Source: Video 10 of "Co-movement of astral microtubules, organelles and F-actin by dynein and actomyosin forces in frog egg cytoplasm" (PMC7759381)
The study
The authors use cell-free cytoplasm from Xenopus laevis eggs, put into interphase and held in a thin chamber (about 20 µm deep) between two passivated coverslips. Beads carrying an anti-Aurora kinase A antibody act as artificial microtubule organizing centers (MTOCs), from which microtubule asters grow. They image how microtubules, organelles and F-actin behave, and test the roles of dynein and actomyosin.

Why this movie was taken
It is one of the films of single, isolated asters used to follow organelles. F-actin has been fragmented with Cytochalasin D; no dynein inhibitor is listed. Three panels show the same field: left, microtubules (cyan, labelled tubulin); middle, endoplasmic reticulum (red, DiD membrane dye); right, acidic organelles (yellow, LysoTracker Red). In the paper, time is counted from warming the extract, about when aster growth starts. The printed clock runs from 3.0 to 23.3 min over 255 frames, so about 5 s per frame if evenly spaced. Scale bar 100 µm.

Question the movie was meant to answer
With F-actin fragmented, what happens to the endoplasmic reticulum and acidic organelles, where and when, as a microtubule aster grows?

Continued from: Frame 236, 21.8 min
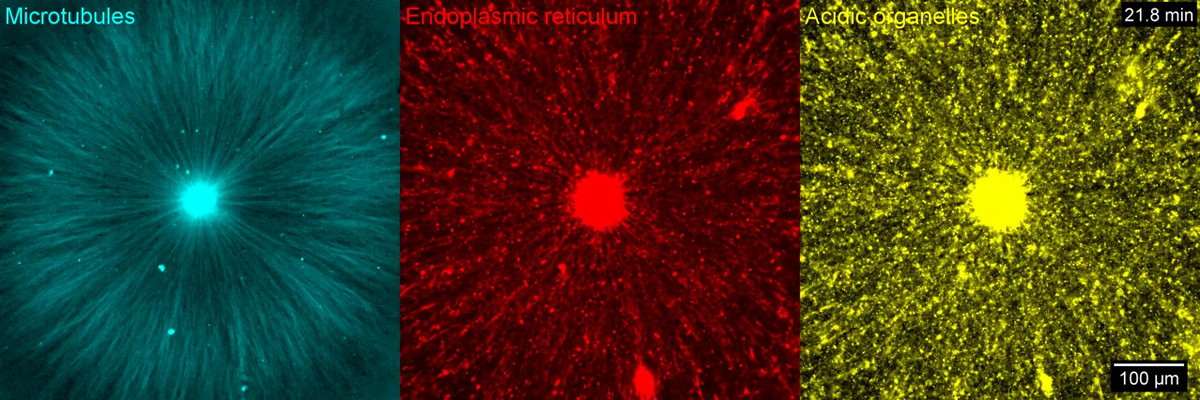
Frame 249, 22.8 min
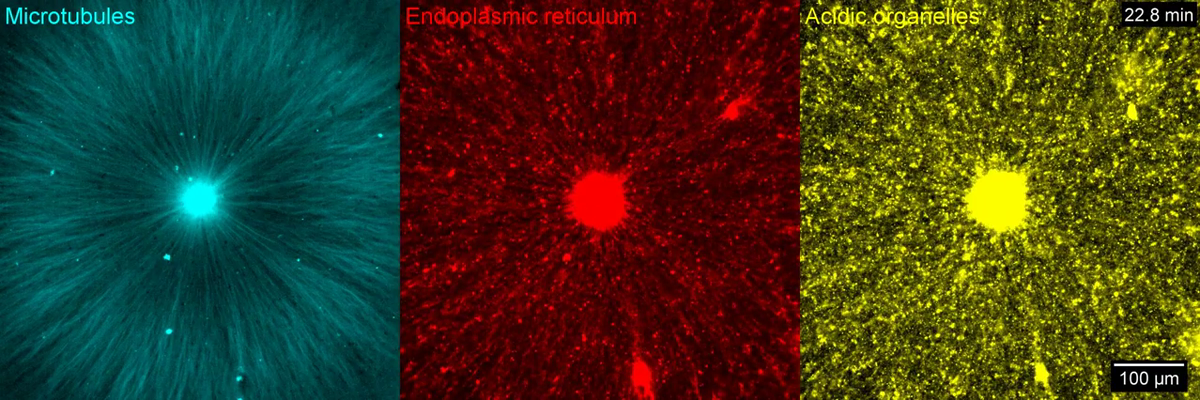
The aster is still hauling cargo inward unevenly, and one slow cargo has picked up speed again. The tubulin-rich aggregate nearest the core, which had crept at about 0.05-0.12 µm/s earlier, closed from roughly 112 to 95 µm from the MTOC, at 0.2-0.3 µm/s. The earlier burst-then-crawl pattern is therefore better read as stop-and-go, probably as dynein teams engage, detach or work against drag and opposing motors.

A small particle beside the core also went inward about 10 µm, mostly after 22.2 min, while its close neighbour hardly moved. Farther out, both large ER and acidic-organelle aggregates advanced some 7-9 µm, about 0.15 µm/s, and kept their tapered shapes. Yet a tubulin particle about 195 µm out, between two advancing cargoes, made no inward progress. Such differences still favour local transport over uniform contraction, though a weak shared inward motion adds to it: ER in the inner aster moves at 0.05-0.08 µm/s and ER beyond 150 µm at about 0.02 µm/s. ER and acidic organelles otherwise keep their radial arrangement.

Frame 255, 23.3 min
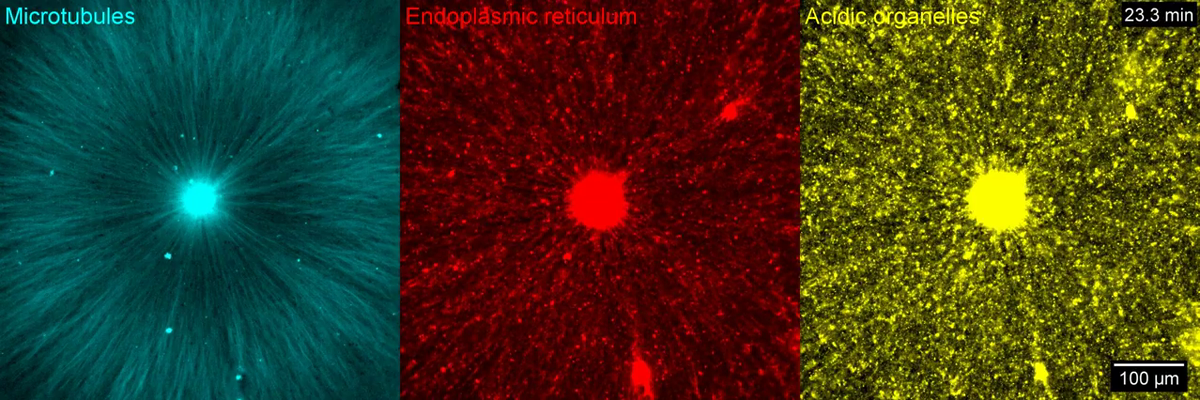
The aster is still drawing membrane into its centre, and this time delivery shows at the saturated ER core. On the side facing the large ER and acidic-organelle aggregate, a thin ER spike thickened over about 25 seconds into a blunt lobe fused with the core. ER pieces line the rays between the two, so this is probably local inward delivery along microtubules, although the aggregate itself remains far out. It crept about 3-4 µm closer, near 0.15 µm/s, and the second large aggregate moved about as little. The tubulin-rich aggregate that had just sped up has slowed to about 0.1 µm/s, which supports stop-and-go hauling.

The microtubule array shows no measurable advance, and both organelles keep their radial streaks. Across the movie, fragmented F-actin did not prevent ER and acidic organelles from moving inward. They did so as a ring-shaped burst that travelled outward with the aster's edge, with still cytoplasm ahead of it and slow transport behind. That order favours microtubule-based transport over uniform contraction of the cytoplasm. Dynein is the likely motor, but without inhibition here that remains an inference.

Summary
The MTOC nucleates microtubules with minus ends at its centre, and their plus ends grow outward. Organelles that bind these tracks can be carried inward, probably by dynein.

At 3.0 min the aster was about 30-35 µm in radius, with ER already clustered on the MTOC inside a thinned ring about 40 µm out, and acidic organelles modestly enriched. By 4.6 min acidic organelles formed a clear rosette. The visible microtubule bundles reached about 115-120 µm by 8.1 min, 155-170 µm by 13.7 min and the sides of the field by 21.2 min.

As they advanced, a burst of inward organelle movement travelled outward with the aster's edge. ER there moved at about 0.15 µm/s near 7 min and nearly 0.3 µm/s after 14 min, then slowed below 0.1 µm/s once the front had passed. The ER-poor ring moved with it, to about 120 µm at 8.1 min, 140 µm at 10.0 min, 190 µm at 13.7 min and 220 µm at 15.7 min. Behind it, scattered ER became radial streaks. Acidic organelles followed the same sequence at about two thirds of the speed, with a shallower ring at first and an equally deep one by 13.7 min. Large aggregates mostly held still until the growing periphery approached, then moved inward in bursts and pauses. By 23.3 min both organelles had dense cores, and ER streaks reached the corners.

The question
With F-actin fragmented, both organelles still moved inward and accumulated at the MTOC, starting near the centre and spreading outward with the aster. The 3.0, 8.1 and 13.7 min frames show the cores growing and the ER-depleted ring moving outward; 21.2 and 23.3 min show alignment across the field, slow residual transport and aggregates still approaching.

The movie answers where and when clearly, and the mechanism only partly. Transport that peaks at the aster's edge, with still cytoplasm ahead, favours movement on microtubules over uniform contraction. Dynein was not inhibited here. In the study's Video 8, with F-actin fragmented, ER gathers at the MTOC when dynein is active but not when it is inhibited with p150-CC1, which supports dynein, at least for ER. With intact F-actin, ER gathers there much less in that video, so actin probably restrains transport; Video 9 shows that intact actin does not abolish the ER-poor rim. Saturated cores still widen, showing continued delivery, but prevent measurement of its total.

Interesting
1. Large aggregates burst at roughly 0.4-0.9 µm/s, then crept at 0.05-0.25 µm/s, and one sped up again; ER as a whole also bursts at the edge and then slows. Motor teams may engage and detach, or work against membrane that becomes linked or crowded. I am fairly sure of the motion, unsure of the cause. Tracking with graded dynein or kinesin inhibition would test it.

2. By 21.2-23.3 min microtubule signal is weaker just outside the core than farther out. It fell there over time, and the saturated tubulin core shrank from about 64 µm across near 13 min to 47 µm. Nucleation away from the centre, or loss of inner microtubules, could produce this. I am moderately sure of the pattern, though background correction may contribute. EB1 imaging with unsaturated tubulin would map growing ends.

3. ER and acidic organelles became brighter, slightly larger clumps well beyond the visible aster between 3.0 and 8.1 min; contrast rose by about a quarter to a third, size by roughly 10% or less. In Video 8, ER contrast far from the MTOC also rises with Cytochalasin D when dynein is inhibited, but not with intact actin. Clumping therefore probably follows loss of actin and needs no dynein. I am moderately sure, as focus or display could contribute. Aster-free extract with and without Cytochalasin D, imaged at fixed settings, would test this.

